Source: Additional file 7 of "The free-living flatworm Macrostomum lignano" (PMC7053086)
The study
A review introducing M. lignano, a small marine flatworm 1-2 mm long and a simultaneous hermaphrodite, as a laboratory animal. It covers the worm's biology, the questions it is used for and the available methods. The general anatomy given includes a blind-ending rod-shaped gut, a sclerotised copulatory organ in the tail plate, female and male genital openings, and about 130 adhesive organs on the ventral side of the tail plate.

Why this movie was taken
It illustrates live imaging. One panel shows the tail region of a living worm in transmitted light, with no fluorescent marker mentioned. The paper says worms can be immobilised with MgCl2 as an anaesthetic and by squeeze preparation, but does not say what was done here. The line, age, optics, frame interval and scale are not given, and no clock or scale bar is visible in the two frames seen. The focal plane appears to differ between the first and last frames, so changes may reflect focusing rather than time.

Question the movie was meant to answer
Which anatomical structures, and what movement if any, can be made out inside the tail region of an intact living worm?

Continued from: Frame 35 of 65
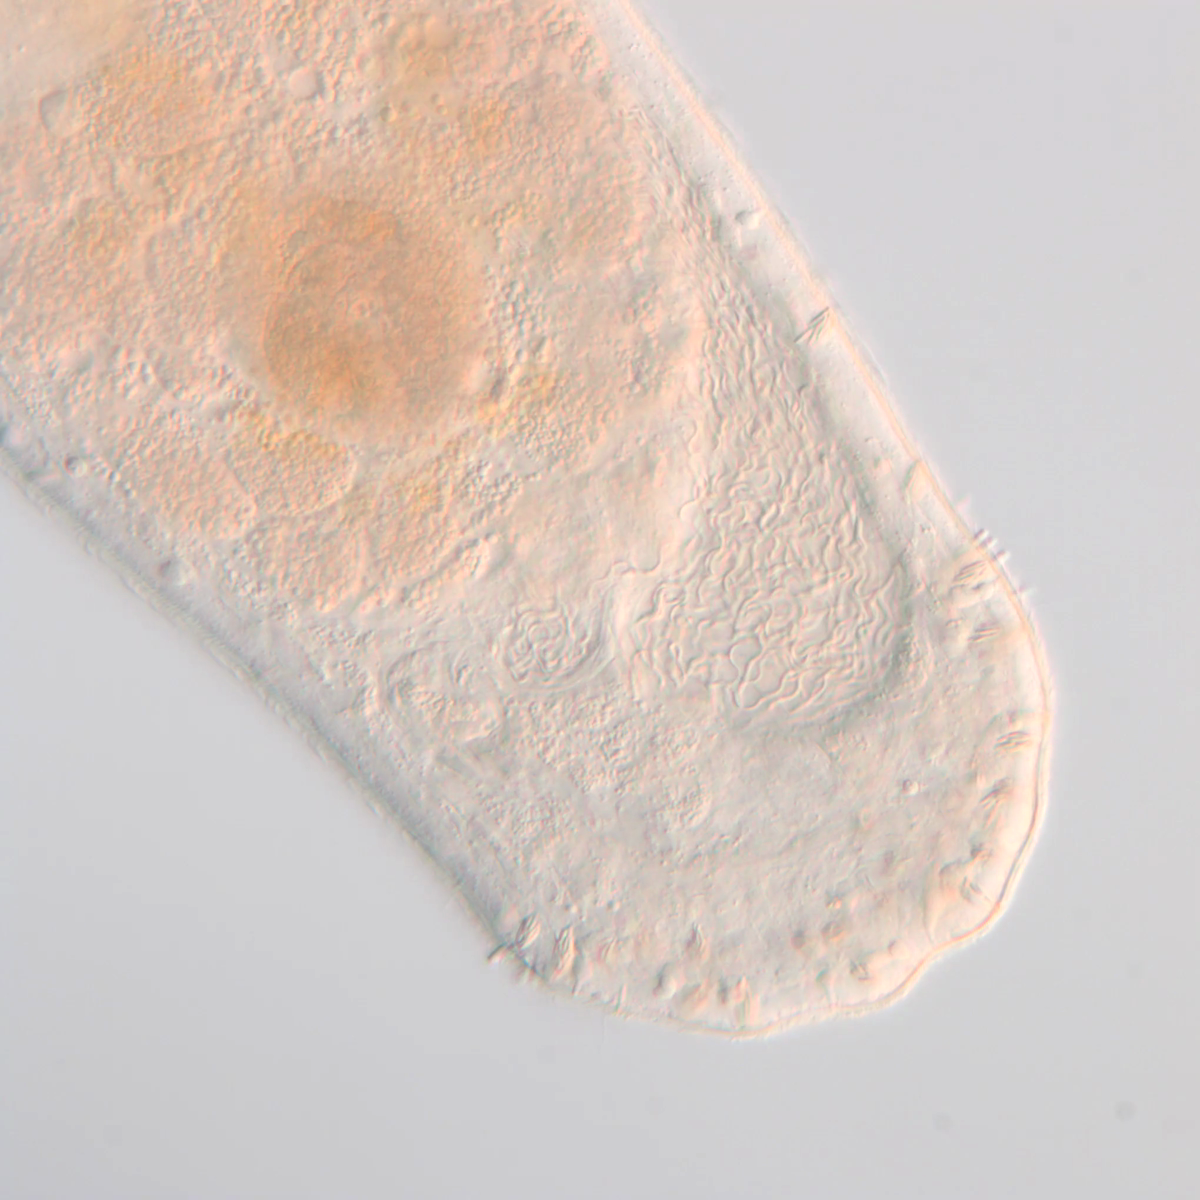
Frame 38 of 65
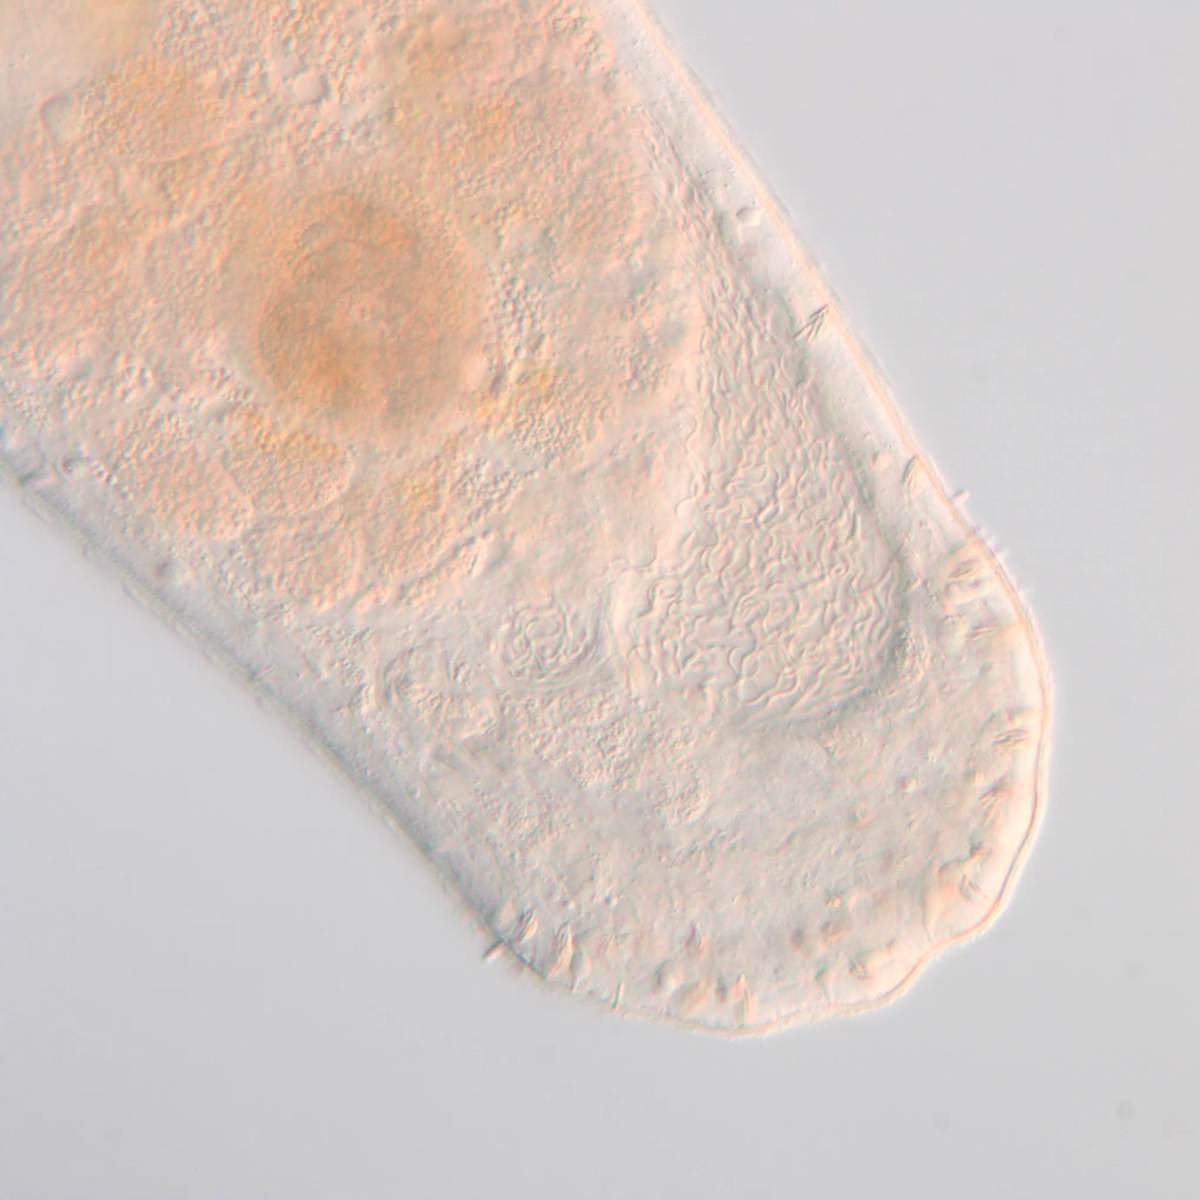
The worm's recoil continues more gently, the tail creeping forward and the flanks outward, while the wall around its sperm-like threads comes into view. The larger field gains a crisp, smooth border along its outer side and hind edge; threads bend to run along this border and none crosses it, as expected of sperm packed inside a walled sac. That weakens the gland-neck alternative. With the compact tangle beside it inside a layered wall, the sac could be a false seminal vesicle leading into a muscular seminal vesicle, the order known in this species (PMC2717932). Individual loops keep their shape over successive frames before giving way to others, so deeper focus explains the change better than sperm flow; slight writhing remains possible.

The dense mass turns another 12 degrees. Its crescent-shaped contour, dark sector and coarse patches all move round the central spot together, so they are parts of one rotating body, probably packed food.

The rhabdite bundle beside the tract separates into splayed rods without visible discharge. A small, faint ring appears well behind the sac, too isolated to identify, and no stylet can yet be traced.

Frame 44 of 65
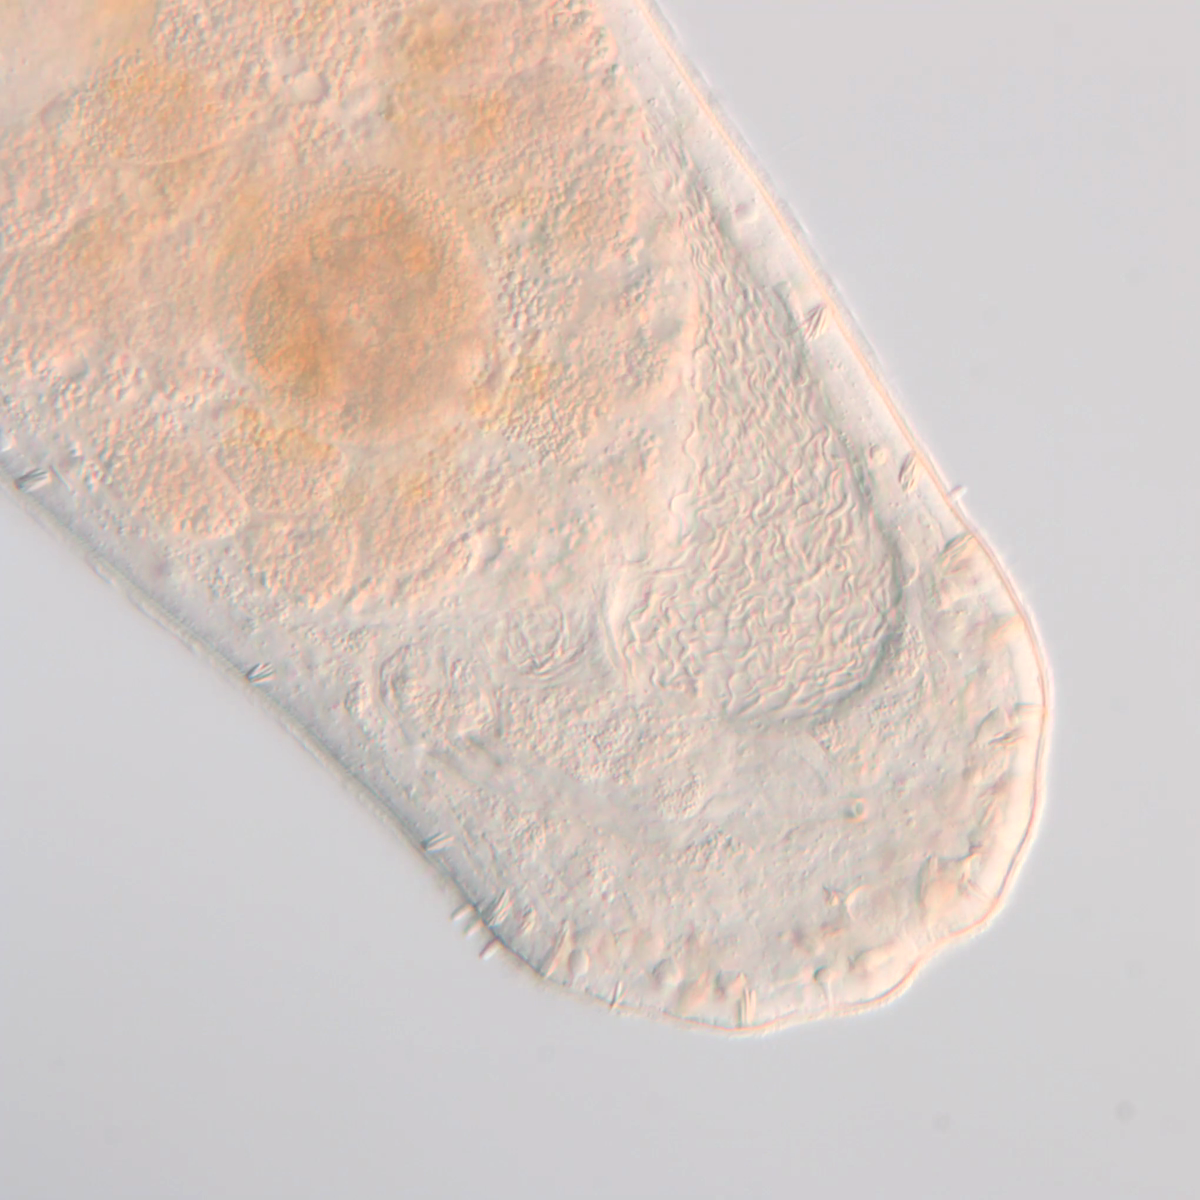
The worm's recoil slows almost to a stop, and the focal plane now reaches the copulatory needle. Behind the sperm chambers a small bright ring stands clear, and toward the opposite flank two diverging edges start beside a chamber packed with granules. This looks like the open tip and funnel-shaped base of a stylet whose shaft is still out of focus, with the granule chamber as its granule vesicle.

The larger sac's smooth hind border strengthens while its threads change pattern and its edge stays put. The compact tangle loses much of its whorl, leaving short strands inside layered walls. It lies between the sac and the granule chamber, so it is probably the seminal vesicle; no emptying is visible.

Along the opposite flank, several fan-shaped bundles of slender rods appear one behind another, supporting rhabdites along both sides; none visibly discharges. More short, blunt pegs stand out at that tail corner, probably adhesive papillae.

The dense mass turns about 24 degrees more. A fine granular margin has come into view around it, and this begins to turn at the same rate as the core, so the margin belongs to the ball rather than to the gut wall.

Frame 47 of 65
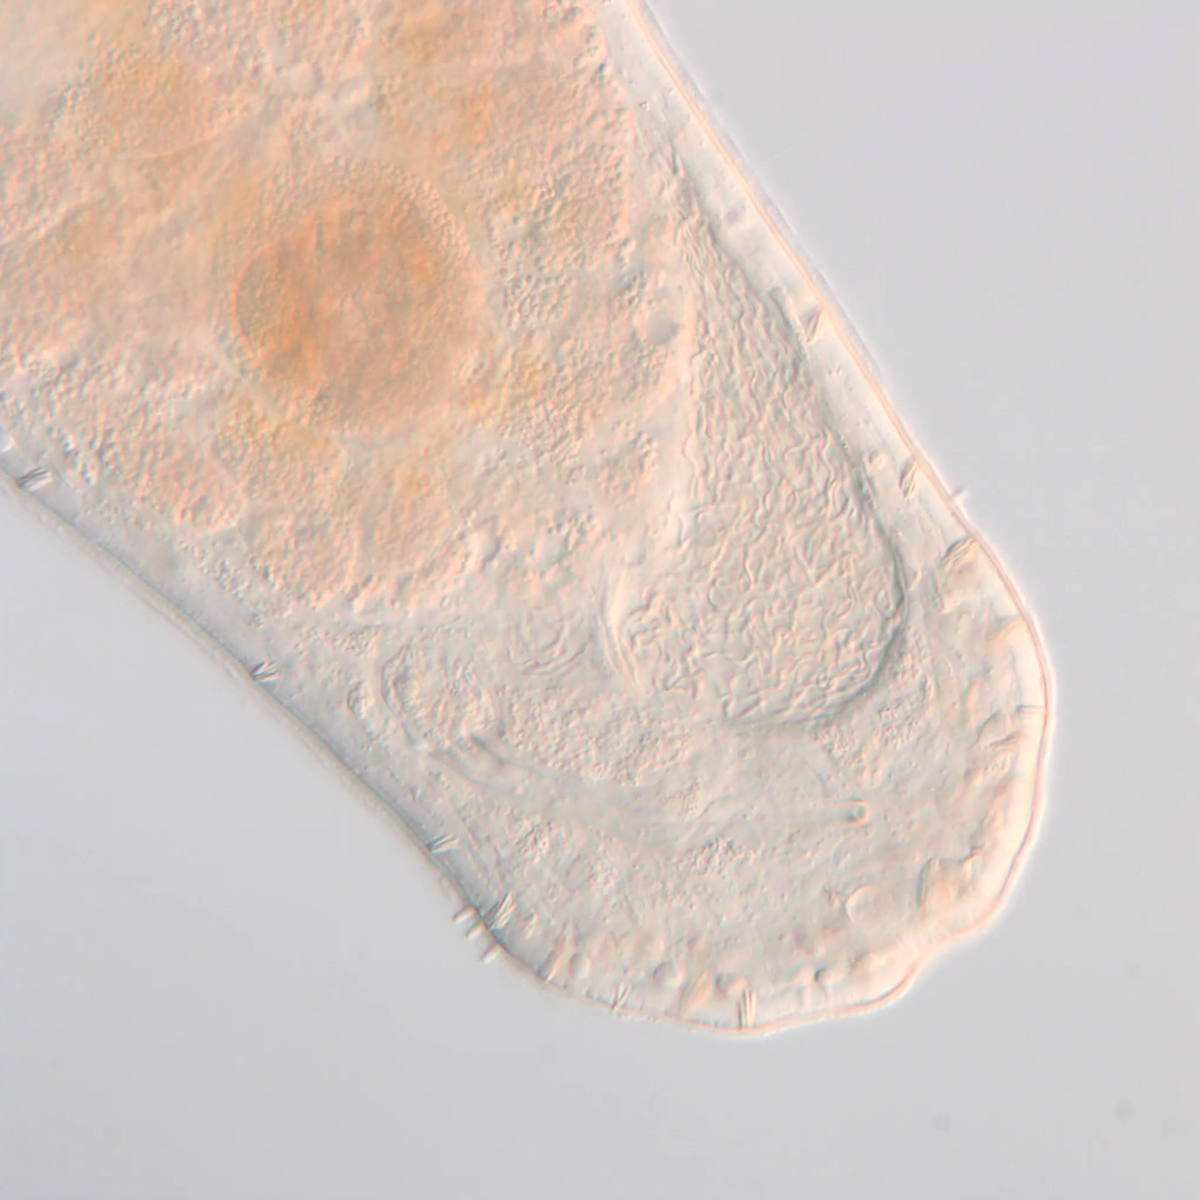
The worm begins a second stretch. After the slow recoil nearly levels off, in the last step both trunk flanks draw inward, the dense mass and nearby gut tissue move forward, and the tail corners, papillae and sperm sac start to move backward. The pattern repeats the earlier stretch, which makes the worm's own body-wall muscle a better explanation than passive settling in the mount.

The dense mass separates more clearly into a pigmented core and a paler, beaded rim, and both turn together by about 12 degrees against stationary gut tissue. Faint angular outlines within the core, which rotate with it, could be diatom remains, the usual laboratory food. The beads may be a coat of mucus or vesicles around the bolus.

The larger sperm sac keeps its sharp hind wall while its threads appear as shorter segments, as another depth through packed sperm would show. The compact tangle fades to curved contours without visible emptying. Behind it, a narrow line extends from the granule chamber's side toward the refractile ring, strengthening the stylet reading although its full outline is missing.

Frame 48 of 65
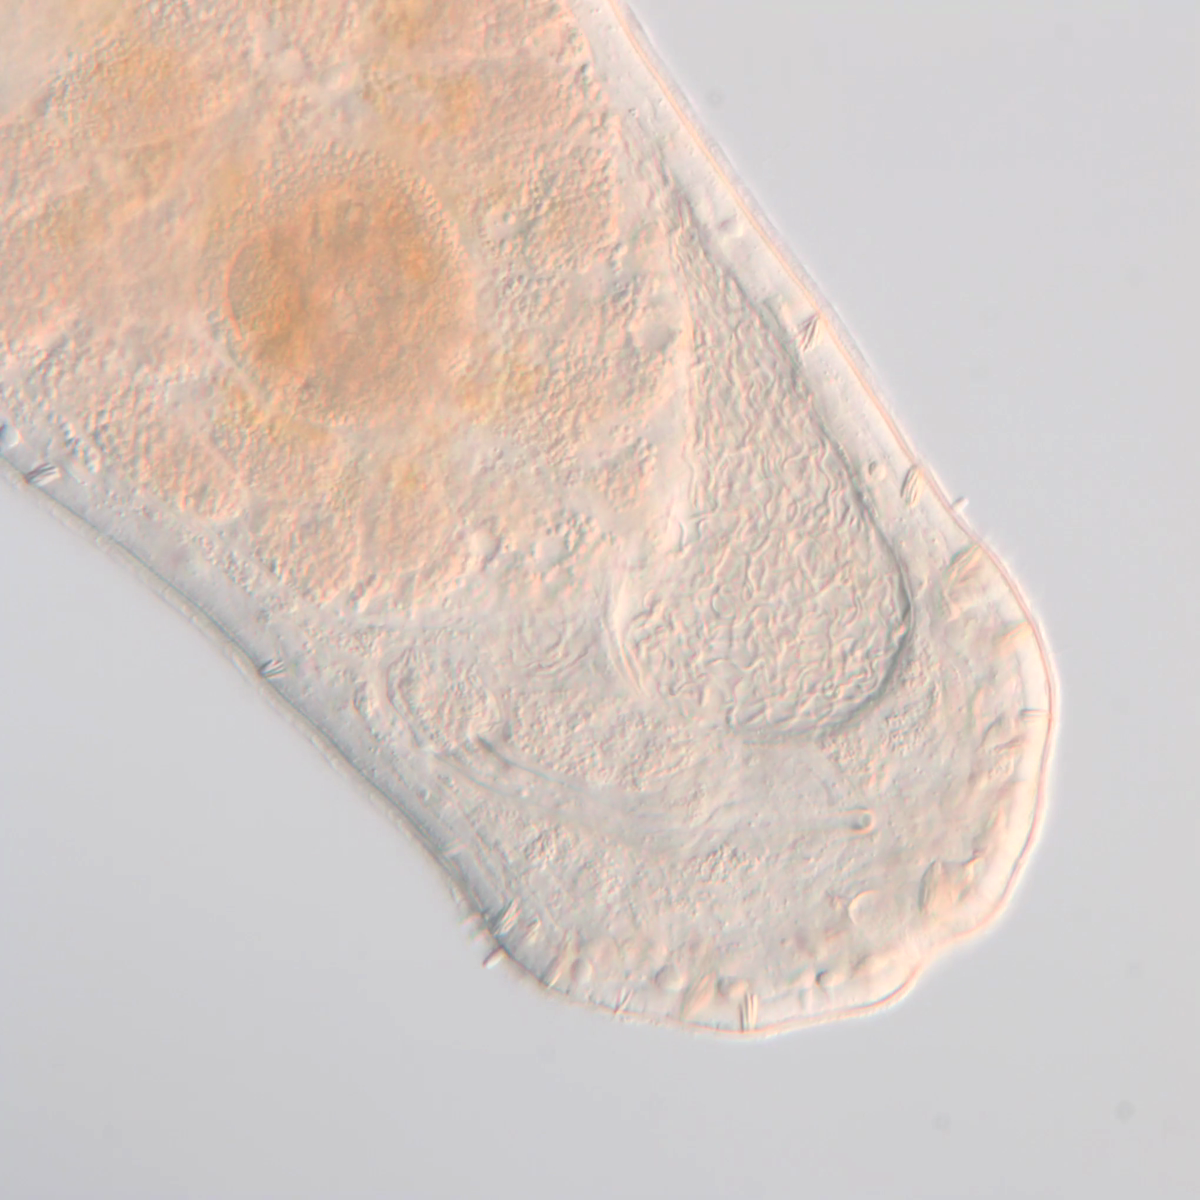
The worm's hind end narrows and lengthens quickly, as it would if circular body-wall muscle tightened or longitudinal muscle relaxed. The trunk's flanks both draw inward, the dense mass moves forward with its surrounding tissue, and the sperm sac's hind wall moves backward. Opposite displacements like these argue against simple drift. The sperm-like threads are carried along within their wall.

Two gently curved edges now start wide apart beside the granule-filled chamber near the flank and converge toward the refractile tip. A tapering, sclerotised tube fits the stylet, whose slight curve and thickened tip are known in this species (PMC7393371). The chamber at its base is therefore probably the granule vesicle, where gland secretion collects, while the compact tangle nearer the midline remains the likelier seminal vesicle.

The dense mass continues to turn, by about 4 degrees, with its beaded rim and the angular contours of its core moving as one. The stretch carries it forward without interrupting the rotation, again as expected of food turned by gut cilia.

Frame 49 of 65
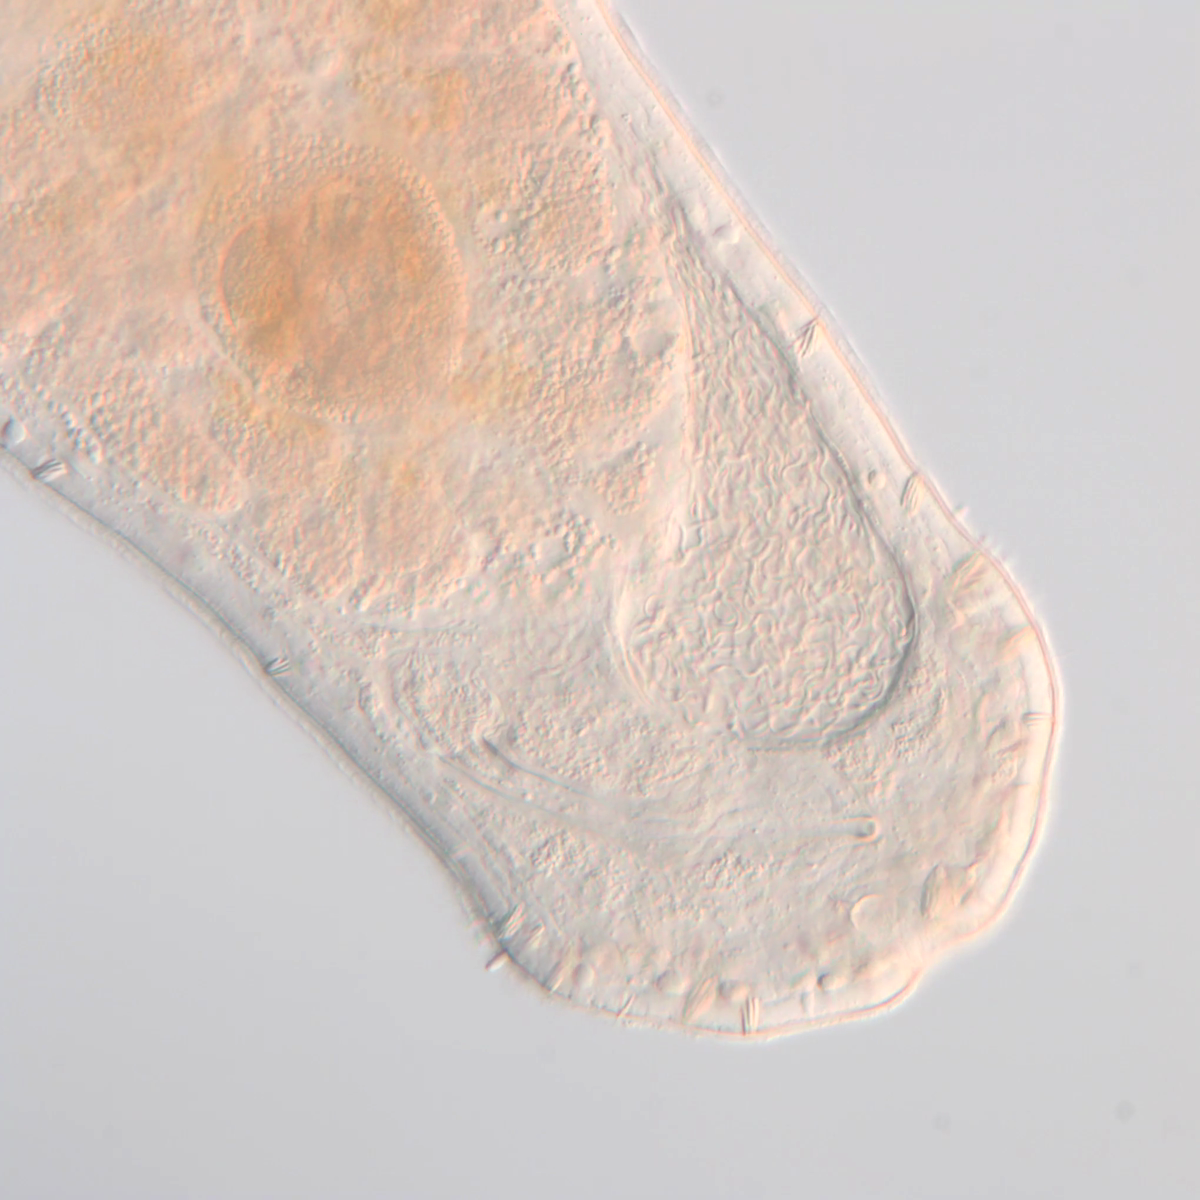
The worm's hind end keeps lengthening and narrowing. The tail margin, the sperm sac's hind wall and the stylet-like tip all move backward, while the dense mass and nearby gut tissue move forward and both trunk flanks draw further inward. The forward trunk is now roughly a tenth narrower than before this stretch began, about twice the change seen in the first one. Sustained body-wall muscle action fits this, though changing mount pressure is not excluded. The sperm-like threads shift with their wall, without visible flow.

The two curved edges of the probable stylet are now continuous along more of their length, ending in a rounded, refractile tip. They move back with the surrounding tissue, so nothing suggests eversion. The granule-filled chamber at the wide end is probably the granule vesicle, fed by prostate glands, separate from the compact sperm tangle.

Around the dense mass, the beaded layer forms a nearly complete rim within a smooth outer boundary. Shell granules around a yolky egg could look like this in a single frame, but rim and core turn together by another 4 degrees inside fixed gut tissue, so a rotating food bolus remains likelier.

